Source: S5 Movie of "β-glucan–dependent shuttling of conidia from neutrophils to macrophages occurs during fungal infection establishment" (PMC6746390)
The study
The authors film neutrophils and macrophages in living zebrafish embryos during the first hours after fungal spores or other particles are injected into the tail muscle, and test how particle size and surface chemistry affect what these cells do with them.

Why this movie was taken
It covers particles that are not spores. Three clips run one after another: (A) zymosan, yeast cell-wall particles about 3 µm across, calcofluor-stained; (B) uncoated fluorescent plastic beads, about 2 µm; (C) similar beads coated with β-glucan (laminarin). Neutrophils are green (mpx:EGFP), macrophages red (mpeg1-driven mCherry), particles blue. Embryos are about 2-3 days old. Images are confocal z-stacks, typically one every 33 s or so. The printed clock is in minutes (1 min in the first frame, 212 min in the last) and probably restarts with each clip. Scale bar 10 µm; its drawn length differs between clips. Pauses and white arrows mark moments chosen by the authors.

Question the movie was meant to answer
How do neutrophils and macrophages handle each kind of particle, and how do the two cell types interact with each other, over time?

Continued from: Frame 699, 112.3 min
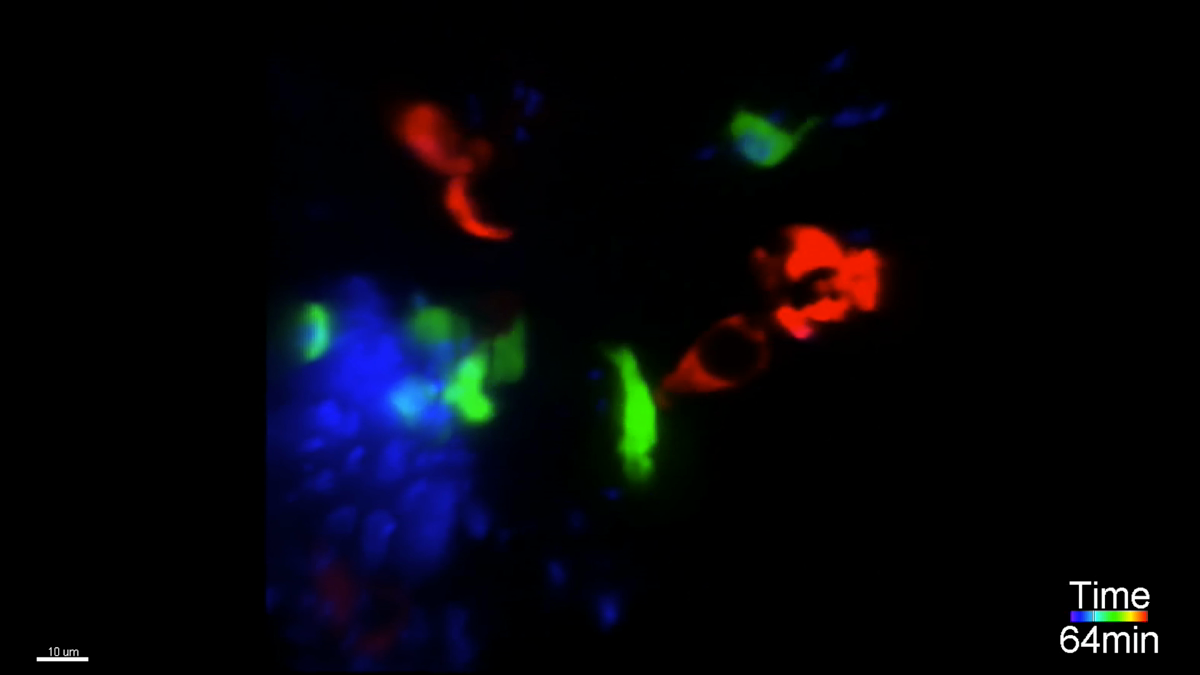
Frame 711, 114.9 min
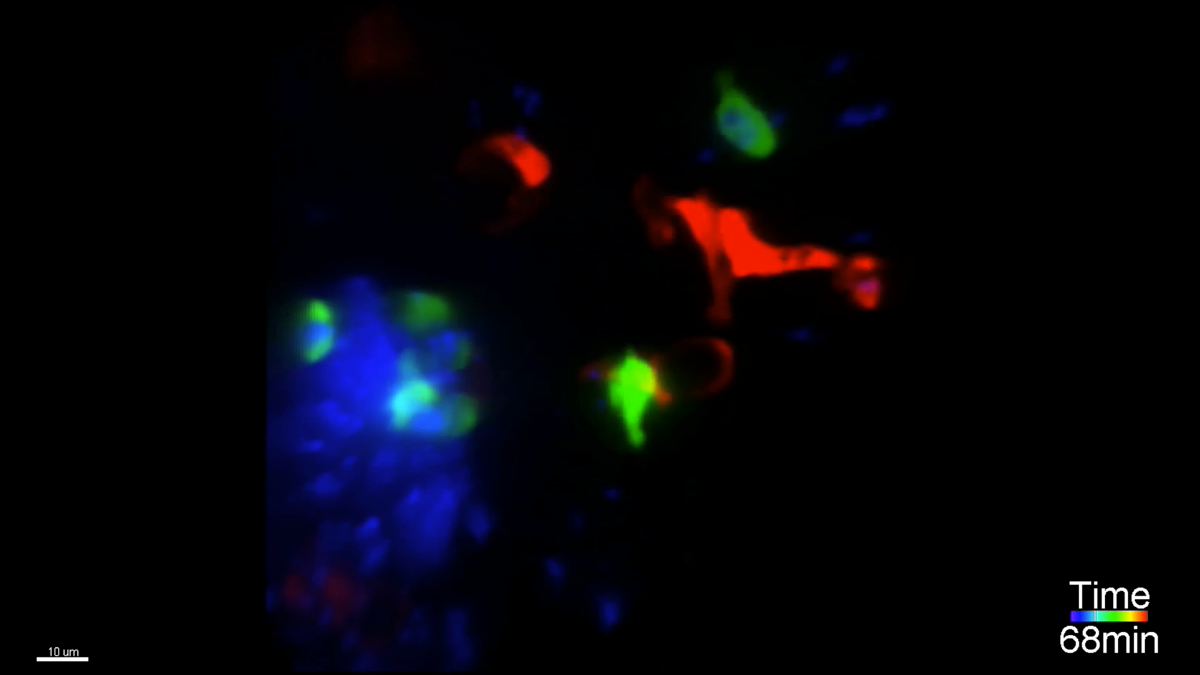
The neutrophils are still moving and feeding, while the large macrophage is changing from a ruffled mass into a stretched, crawling cell. By 68 min on the clock it has pushed processes toward the ring-shaped macrophage and to within about 10 µm of the upper bead-loaded neutrophil. Bead signal lies inside its trailing lobe, so it has probably engulfed at least one free bead, strengthening the earlier hint of binding. No EGFP accompanies that bead.

The upper carrier keeps its load, withdraws one process and extends another, which favours a living cell.

A bright, apparently bead-free neutrophil leaves the ring-shaped macrophage, then a similar one overlaps its process at 68 min. Returning would take about 30 µm in a minute, fast even for a neutrophil, so it may be a second cell. The macrophage's process had already stretched to stray beads, and its dark space stays empty of EGFP, so this is contact, not efferocytosis.

At the deposit, EGFP now rims bead signal in several neutrophils, consistent with continued loading.

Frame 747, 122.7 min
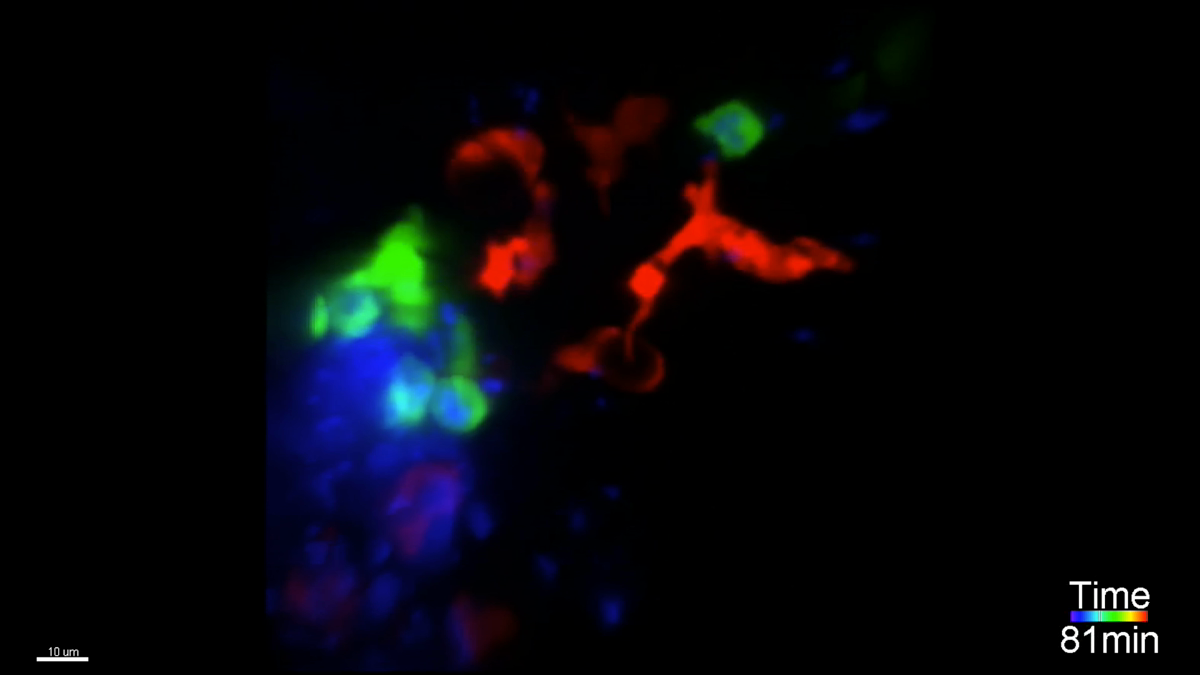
Neutrophils are building a cluster on the bead deposit while macrophages close in, but none is eaten. Brightly labelled neutrophils crawl around the upper margin from 73 min on the clock. By 77 min a bead-bearing one has joined there, and by 81 min about six EGFP profiles crowd the deposit, several rimming beads. This strengthens the case for clustering, though LTB4-like relay and attraction by the deposit remain indistinguishable.

The large macrophage probes in several directions. It touches or overlaps the upper carrier at 71 min, withdraws, then by 81 min sends one process back to within a few micrometres and another onto the ring-shaped macrophage. As its rear lobe shrinks, bead signal appears in its body, supporting an engulfed bead being carried along. The carrier keeps its beads and reshapes, so it is probably alive and this is still only contact.

The crescent-shaped macrophage near the deposit extends an arm that curls around bead signal without EGFP, suggesting direct uptake. Another macrophage overlaps beads within the deposit from 77 min, although depth overlap could mimic this.

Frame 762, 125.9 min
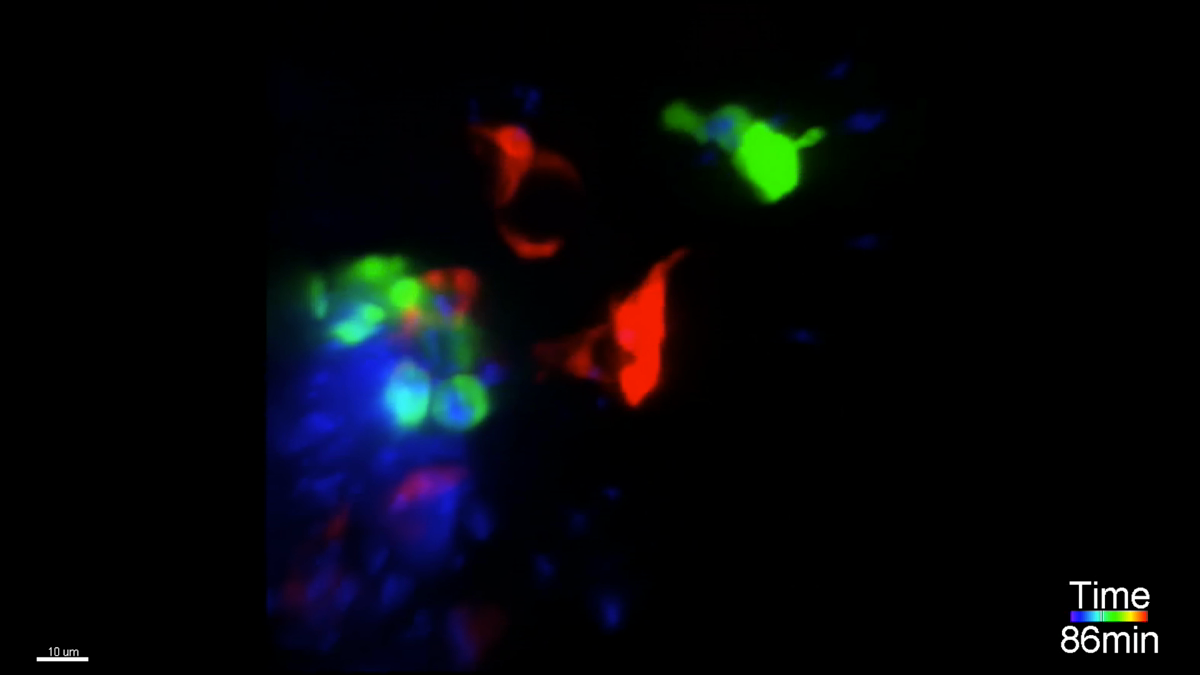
The macrophages are changing partners while the upper bead-loaded neutrophil keeps its cargo, so efferocytosis has still not begun there. By 82 min on the clock the large macrophage has withdrawn its thin process from the ring-shaped macrophage. It then pulls in the one near the carrier and moves its body over the ring cell by 86 min, tail trailing and bead signal still inside. This polarised crawl, probably driven by actin at the front and myosin at the rear, takes it away from a bead-laden neutrophil within reach.

A bright neutrophil enters at 83 min and reaches that carrier by 86 min, covering roughly 15 µm in the last minute. The carrier extends a lobe on its far side, more evidence that it is alive.

At the deposit, what I called the crescent macrophage's arm separates by 83 min, so it is probably another macrophage. Its mCherry overlaps neutrophil EGFP at 84 to 85 min, then less; the EGFP cell remains, favouring contact or depth overlap over engulfment.

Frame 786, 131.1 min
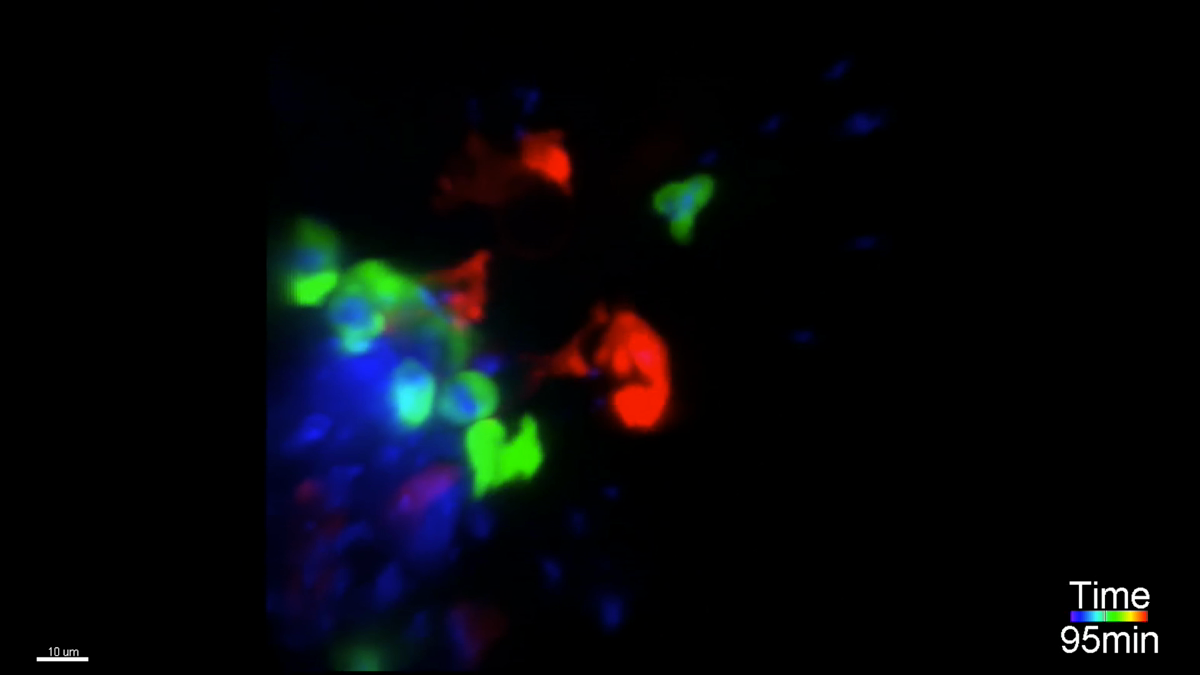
Neutrophils keep recruiting to the bead deposit, and macrophages still eat none of them. The bright neutrophil leaves the upper carrier by 88 min on the clock without visible beads, so they only touched. It crawls past the large macrophage unharmed and reaches the deposit by 91 min, covering roughly 60 µm at about 10 to 12 µm/min, then slows and reshapes along the loaded cells. Such a directed run, then slowing, fits chemotaxis to cluster signals such as LTB4, or to the deposit itself. Others enter from the far side from 91 min, and one at the margin overlaps beads by 95 min.

The carrier keeps its beads, changes shape repeatedly and shifts about 18 µm, strong evidence that it is alive and motile.

The large macrophage stops travelling and alternately stretches and curls over the ring-shaped cell, its bead signal retained. The crescent-shaped macrophage gathers its mCherry to one side, leaving only a faint rim around its dark space; it is probably withdrawing or changing depth, not digesting a neutrophil.

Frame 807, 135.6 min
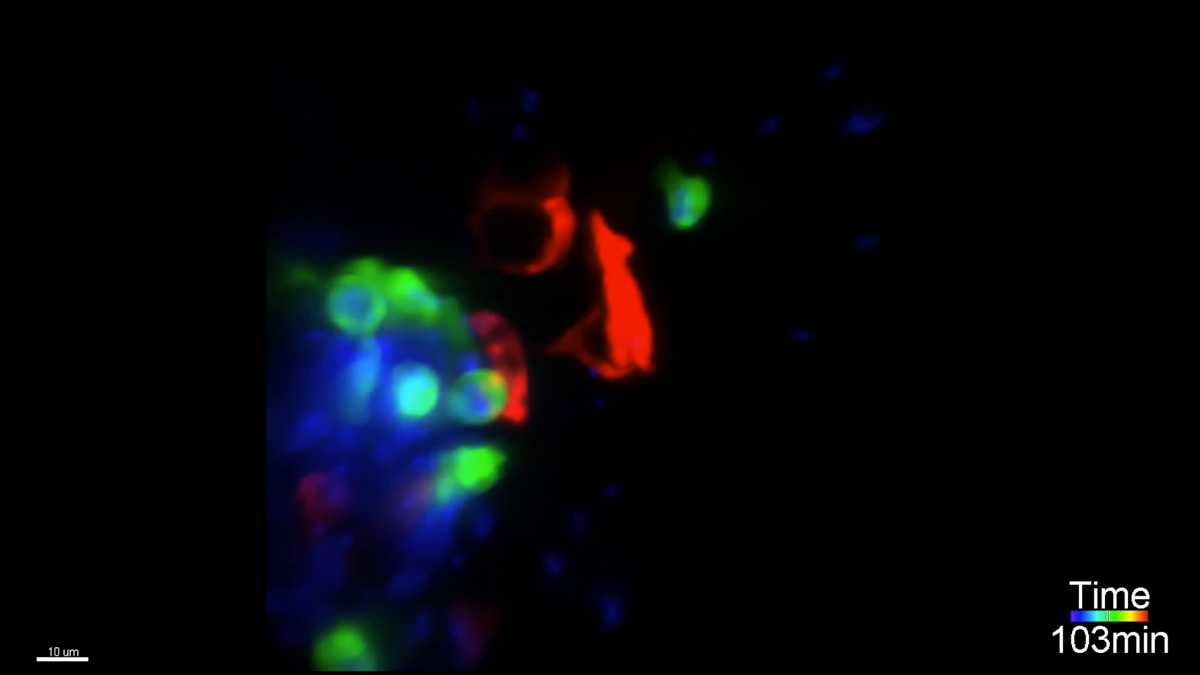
A macrophage is now closing on a round, bead-loaded neutrophil at the deposit margin, the best candidate yet for efferocytosis. From 95 to 100 min on the clock, this macrophage flattens and creeps along the neutrophil cluster, about 2 µm/min. By 103 min it curves around one side of the neutrophil, and mCherry overlaps EGFP at their border. The neutrophil has stayed round and nearly stationary, its EGFP rimming the beads, which fits a cell that is dying and exposing "eat-me" signals, but also one merely packed with beads. It is not enclosed, so this could still be contact or depth overlap.

The crescent-shaped macrophage's rim brightens again around its empty dark space, so its earlier fading was reversible. The ring-shaped macrophage lies partly beneath the large one, which repeatedly contracts and stretches, reaching about 33 µm long, and keeps its bead signal; the upper carrier stays loaded and changes shape. The marginal neutrophil I described as overlapping beads shifts off bead signal by 97 to 99 min, so uptake there is doubtful.

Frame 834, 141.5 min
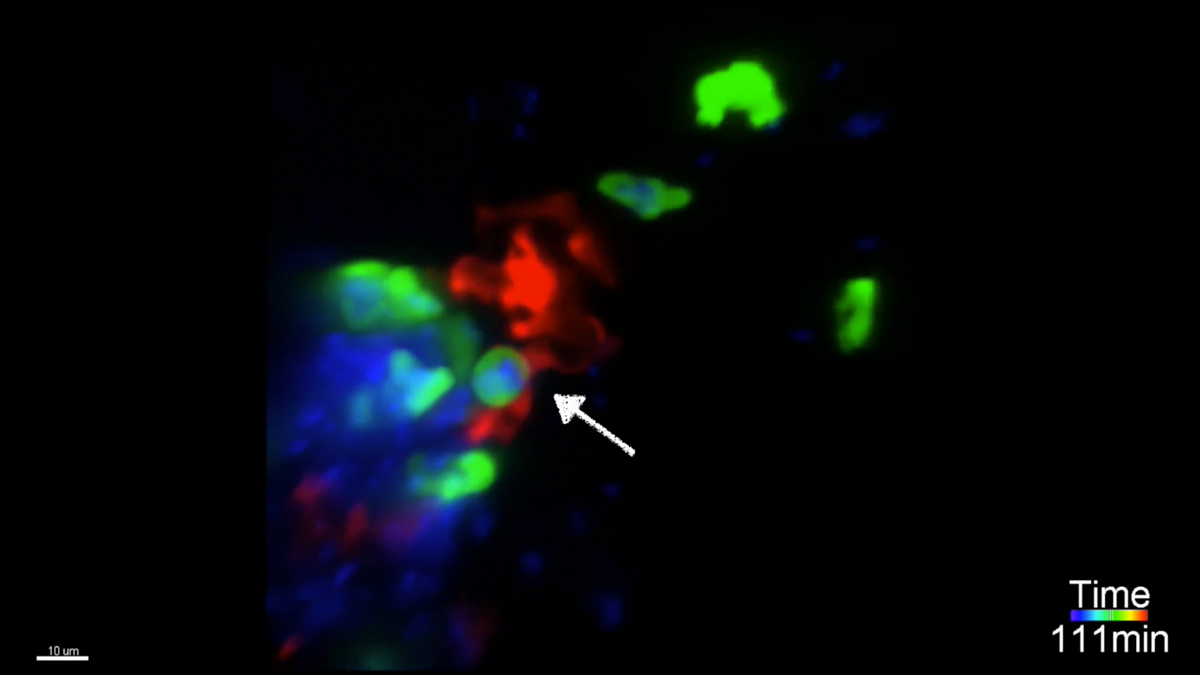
A second macrophage reaches the bead-loaded neutrophil at the deposit margin, so efferocytosis may be starting, though the cell is not enclosed. Between 103 and 109 min on the clock the neutrophil shifts about 6 µm into the space the adjacent macrophage occupied, while that macrophage's mCherry redistributes beneath and beside it. The neutrophil stays round, with an intact EGFP rim around its beads and no crawling lobe. That fits a dying cell being bound by macrophages, and the authors' arrow marks it at 111 min. Its undimmed EGFP argues against advanced digestion.

The large macrophage shifts its main mass nearly 20 µm toward the deposit by 109 min and so uncovers the ring-shaped macrophage, whose dim, rounded outline still has bead signal at its edge. By 110 to 111 min an mCherry process on the side of this ring-shaped cell touches the neutrophil's other side, where the arrow points, so which macrophage would engulf it is uncertain. The crescent-shaped macrophage's rim opens as the large one's mass moves into it.

The upper carrier, by contrast, swaps its lobe from side to side and elongates with its beads, so carrying a load does not by itself immobilise neutrophils. Two other bright neutrophil profiles appear nearby, consistent with continuing recruitment.

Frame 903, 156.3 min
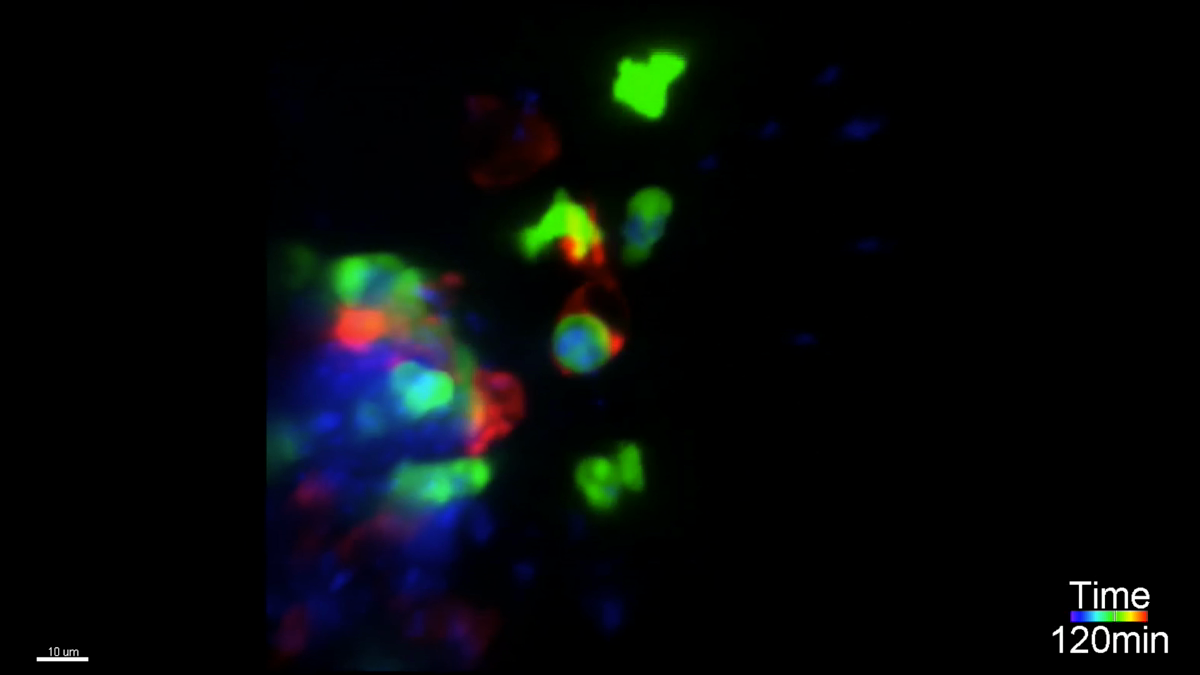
The ring-shaped macrophage is now engulfing the bead-loaded neutrophil, the clearest evidence so far for efferocytosis. Up to 112 min on the clock the neutrophil sits at the deposit margin. By 116 min it has left the deposit, touching a bright extension of this macrophage's rim, and by 120 min mCherry borders it on several sides. It has moved about 17 µm in 8 min while staying round, with no crawling lobe, so it was probably pulled in by the macrophage's actin and myosin. EGFP and beads travel together, which is not a shuttle. The undimmed EGFP suggests early engulfment, before much acidification, and does not prove the neutrophil was dead beforehand.

This settles which macrophage took it: the lower one stays at the deposit, and the large one's bright mass separates and shifts toward the clustered neutrophils. The macrophage's empty dark space persists beside the new cargo, so the two are separate.

A bright, bead-free neutrophil overlaps its upper process at 120 min, probably only in contact. The upper carrier keeps its beads and reshapes, still alive and uneaten.

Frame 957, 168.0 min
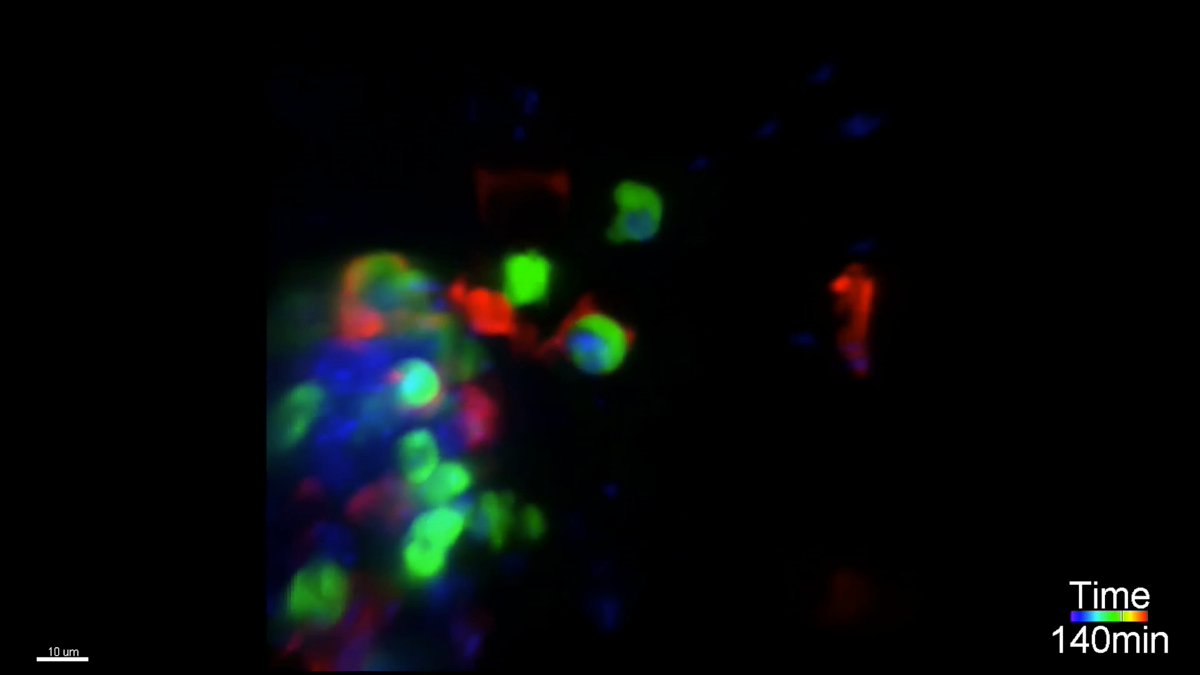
The ring-shaped macrophage closes around the bead-loaded neutrophil and keeps it, strengthening the case for efferocytosis. From about 122 min on the clock mCherry lies all round the neutrophil's edge, and to 140 min the neutrophil stays round and travels no further. The beads settle to one side, but its EGFP remains as bright as at capture, so digestion has not visibly begun. As the rim spreads, between 120 and 127 min, the macrophage's empty dark space shrinks and disappears; the cell may be spending that membrane on the new phagosome, which is a guess.

A brighter mCherry mass, separated from the thin rim by a gap at first, slides along one side of the wrapped cell from 127 to 132 min, passes to the other side, and by 140 min is about 20 µm away and joined only by a thin process. It is probably a second macrophage that probes the meal without taking it.

At the deposit, macrophages may be engulfing two more neutrophils. By 127 min mCherry arches over the uppermost one, whose EGFP dims, fitting either acidification or depth; by 133 to 140 min it also rims a rounded, bead-packed one.

A bright neutrophil touches the captured cell at 127 min and leaves by 130. The upper carrier keeps its beads, so living carriers remain uneaten. More neutrophils gather at the lower deposit, and a new macrophage arrives by stray beads.

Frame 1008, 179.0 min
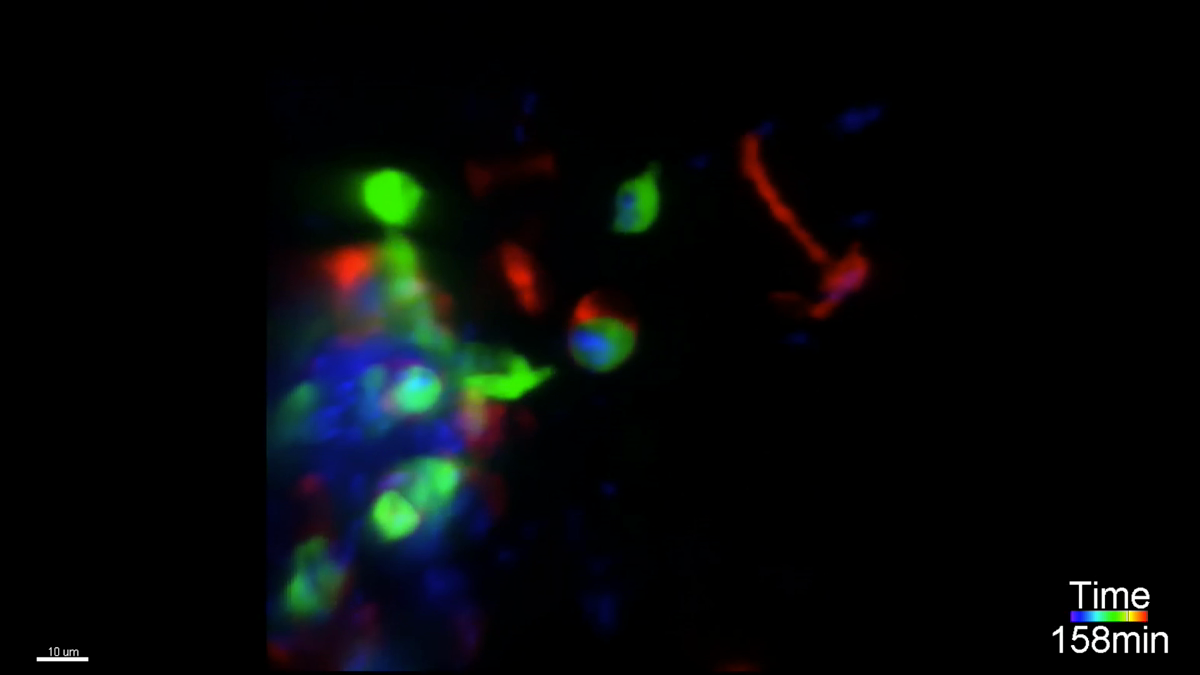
The ring-shaped macrophage keeps its neutrophil-and-bead meal while most free neutrophils keep moving, so efferocytosis looks sustained rather than a passing contact. By 145 min on the clock the neighbouring bright macrophage has pulled away toward the deposit, and the captured cell keeps its own mCherry rim. By 158 min the rim has gathered into a cap. The captured cell's EGFP has begun to fall: it is steady until about 145 min, then roughly 40% lower by 159 min, while bead signal barely changes. Selective loss of EGFP fits early acidification and proteolysis in the phagosome better than a cell sinking out of focus.

A bright neutrophil overlaps the captured cell from 153 to 157 min; by 158 min one like it is stretched at the deposit edge, so passing contact is likely. The upper carrier keeps its beads and reshapes.

At the deposit, the lower neutrophils pack tightly around beads while two dim ones apparently leave, so clustering is dynamic. mCherry stays over the dim uppermost neutrophil, consistent with engulfment. The distant macrophage carries bead signal without EGFP, probably direct uptake; a thin, roughly 28 µm process now reaches toward another bead.

